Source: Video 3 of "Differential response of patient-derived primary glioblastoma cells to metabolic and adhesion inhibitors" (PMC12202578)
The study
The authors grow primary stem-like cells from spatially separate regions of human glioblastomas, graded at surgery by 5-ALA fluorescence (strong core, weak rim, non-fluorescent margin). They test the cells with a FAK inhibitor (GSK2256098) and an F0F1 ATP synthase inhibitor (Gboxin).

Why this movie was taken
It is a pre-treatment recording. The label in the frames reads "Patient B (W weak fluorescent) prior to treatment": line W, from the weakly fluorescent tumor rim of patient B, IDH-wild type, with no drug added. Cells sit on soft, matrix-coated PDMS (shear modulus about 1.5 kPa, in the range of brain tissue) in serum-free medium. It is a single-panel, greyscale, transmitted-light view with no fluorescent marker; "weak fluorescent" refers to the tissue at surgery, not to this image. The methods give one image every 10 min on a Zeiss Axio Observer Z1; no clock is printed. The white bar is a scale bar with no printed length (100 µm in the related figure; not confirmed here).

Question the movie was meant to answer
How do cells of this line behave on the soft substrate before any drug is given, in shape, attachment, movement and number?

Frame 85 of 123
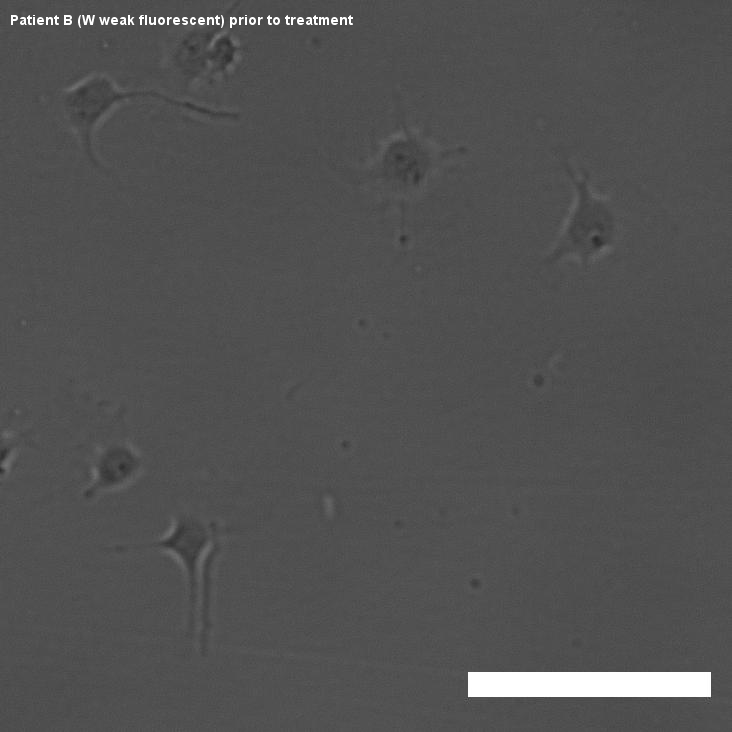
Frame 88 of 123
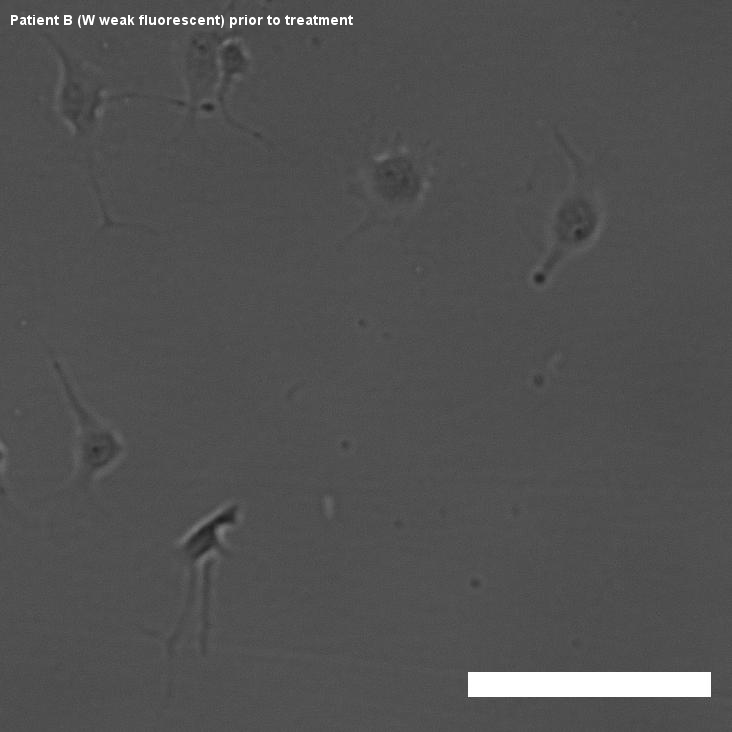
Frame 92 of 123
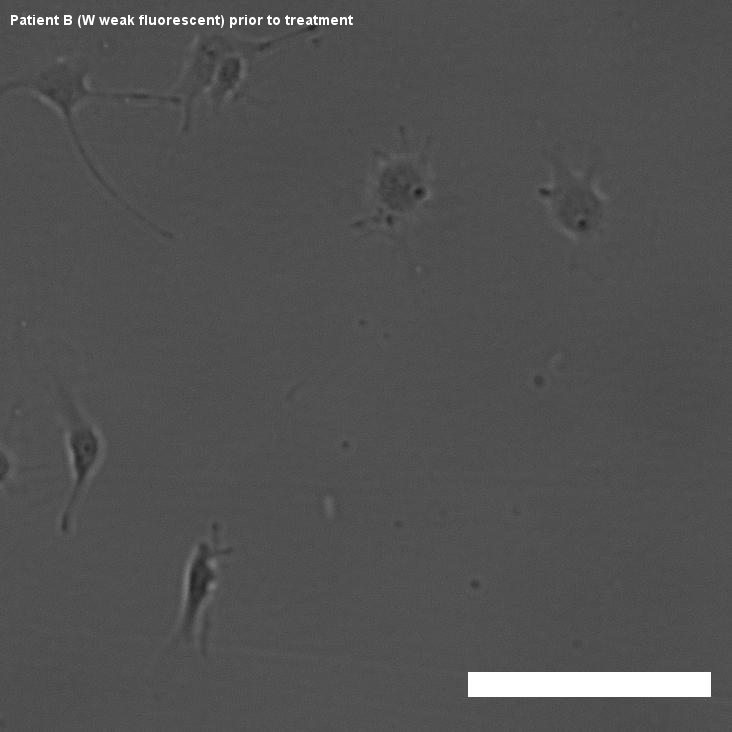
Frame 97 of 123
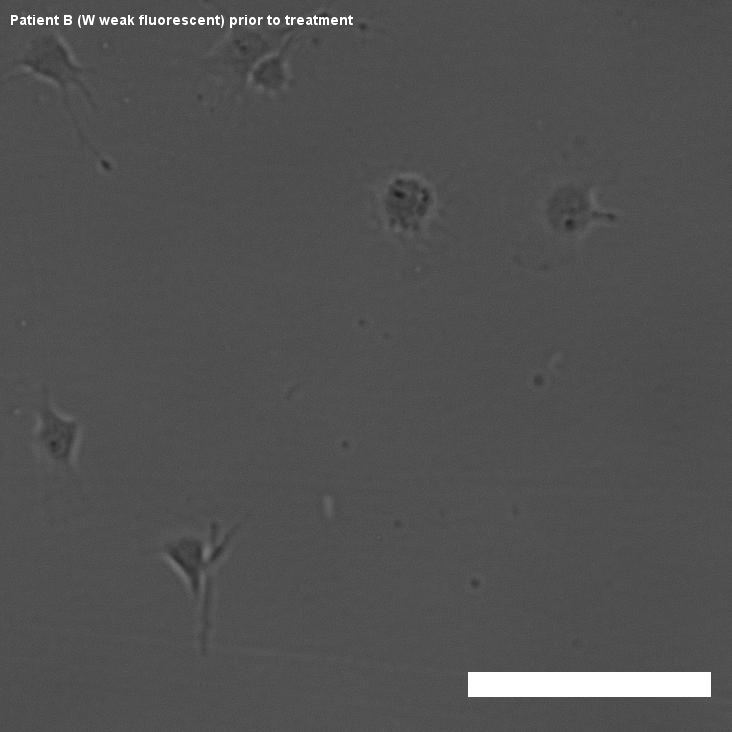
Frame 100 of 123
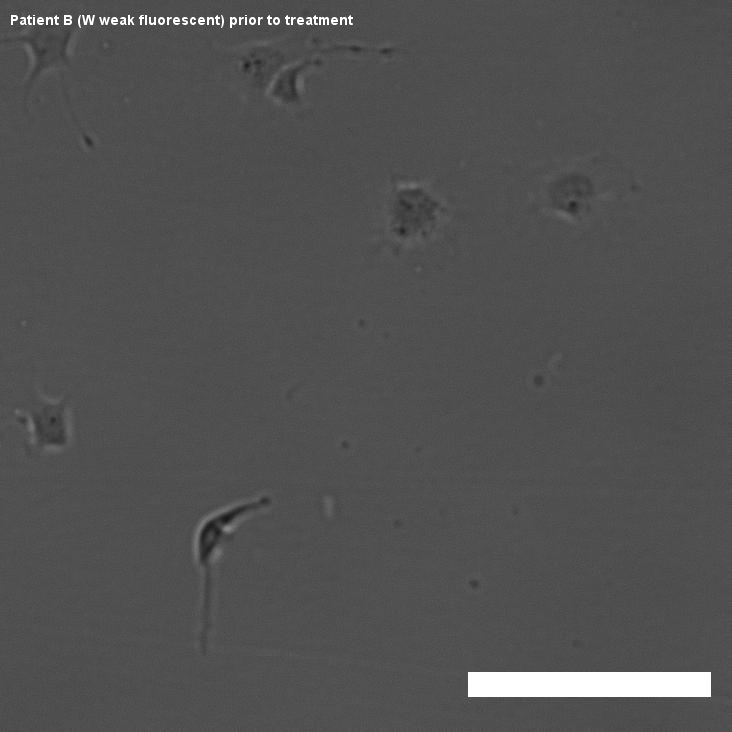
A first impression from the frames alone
One contact lasts over 6 h and the pair travels together. Seen: other visible contacts in this field mostly break within tens of minutes, but the compact newcomer stays against or overlapping the flat cell from about frame 84 to the end, while the pair moves roughly 0.4 to 0.5 scale bar down and away from the left edge. The partners keep different shapes: one flat with long arms, one small and dense. Inference: selective adhesion, sisters reuniting, one cell riding on the other, or an early engulfment-like state are all possible. The pair differs from the contact-breaking rule stated in the summary.

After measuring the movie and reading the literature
Two tumor cells touch and travel together
In an untreated brain-tumor culture, one small dense cell meets a flat neighbor, stays against it for about six and a half hours until the recording stops, and the two move about half a scale bar together, with no sign that either swallows the other.

What cannot be tested comes first: the movie has no junction marker, no side view and no earlier history for these cells, so a bond, the layering of the cells and their kinship are all inference. The evidence is one pair in one field.

What is seen is clear. A small dense cell enters on its own at frames 77-78, approaches a flat cell, and lies against it from frame 83 or 84. In 41 of 41 consecutive frames to 123 no clear gap was seen, at least 6.5 h at the stated interval. Centres stay 0.11-0.21 scale bar apart while each moves about half a bar.

Distance moved says little, since lone neighbors moved 0.28 to 0.76 bar. Timing says more: detrended 30-min displacements of the pair correlate at 0.59, against -0.24 to 0.25 in the nine other pairings, with 0 of 32 time shifts reaching it. This is weakened by contact itself, by hand-placed seeds used for the pair only, and by an undetrended correlation of 0.51 with a non-touching neighbor. It supports joint movement, not a mechanism.

Both are living cells. The dense one sends out fine processes and keeps its rim; the flat one moves its arms independently. The dense cell slides round the flat one's edge through about 70 degrees. Its area does not shrink and the centres do not close, so engulfment is unlikely.

Is it an exception? The one other body contact followed in this field lasted about 1.5 h, and a daughter bridge about 3 h. One comparison cannot make a rule. In untreated S1 cells from the same patient, two pairs stay near each other for many hours, but with visible gaps or only arm contact. S1 clusters in full body contact persist for about 200 frames only after Gboxin. In N1, frames sampled every eighth showed cells touching at times, but no contact shown to last this long. Lasting body contact without drug is thus established only for this pair.

The best reading is ordinary adhesion between two motile cells (about 65%), with chance or shared guidance next. Selective adhesion is untested.

The source paper uses the movie for division; Figs 2 and 3 do not address contacts. Contacts of 4-10 h are known in colliding epithelial cells, and N-cadherin cohesion in migrating glioma. One pair adds a case, not a principle.

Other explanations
1. Chance co-confinement or shared guidance without a bond (about 17%). For: a lone neighbour also moves downward 0.47 bar; undetrended correlation with it reaches 0.51 at lag 6. Against: detrended correlation is high only in the touching pair; no shift matches it.
2. Sisters reuniting after an off-field division (about 12%; could coexist with adhesion). For: compact newcomer could be recently divided; sisters stay linked about 3 h elsewhere. Against: no division seen; they enter at separate points of the top edge. Untestable here.
3. Early engulfment or cell-in-cell (about 4%). For: partial overlap. Against: area does not fall, no vacuole, rim and processes persist, centre distance does not close.
4. Debris, a lobe of the flat cell, or stage drift (about 2%). Against: separate entry, own protrusions, fixed background dot.

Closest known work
Nearest opened: PMC3422298 (passages). It times contacts between colliding migrating MDCK cells; characteristic lifetimes 4-10 h, shorter with more laminin, E-cadherin involved. Same: a collision followed by hours of body contact scored by eye. Differs: epithelial cells, over 50 pairs per trial. What is left as new is one glioblastoma pair on soft PDMS.
PMC10937189 (passages): pediatric high-grade glioma migrating from spheroids; N-cadherin contacts slow migration on matrix and reduce individual escape. Same: glioma-glioma adhesion in migration. Differs: spheroids, no isolated pair.
PMC7415261 (searched by word): the same group's single-cell tracking and matrix adhesion on 1.5 kPa PDMS; no collision analysis surfaced.
Abstract openings only: PMC6212459, cohesive pattern in primary glioblastoma spheroids; PMC4552721, some cell types stay in contact after collision; PMC5505699, mitotic entosis, not matched.

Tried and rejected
Automatic tracking of the compact cell was caught by the printed label, so seeded tracking with the label masked was used. Static-dot drift tracking was noise and not used. Debris, lobe, stage drift and progressive engulfment were tested and not supported. My earlier statement that untreated S1 contacts are as long or longer was withdrawn: those pairs show gaps. Contact durations in other movies were judged by eye in sampled frames, not by tracking.

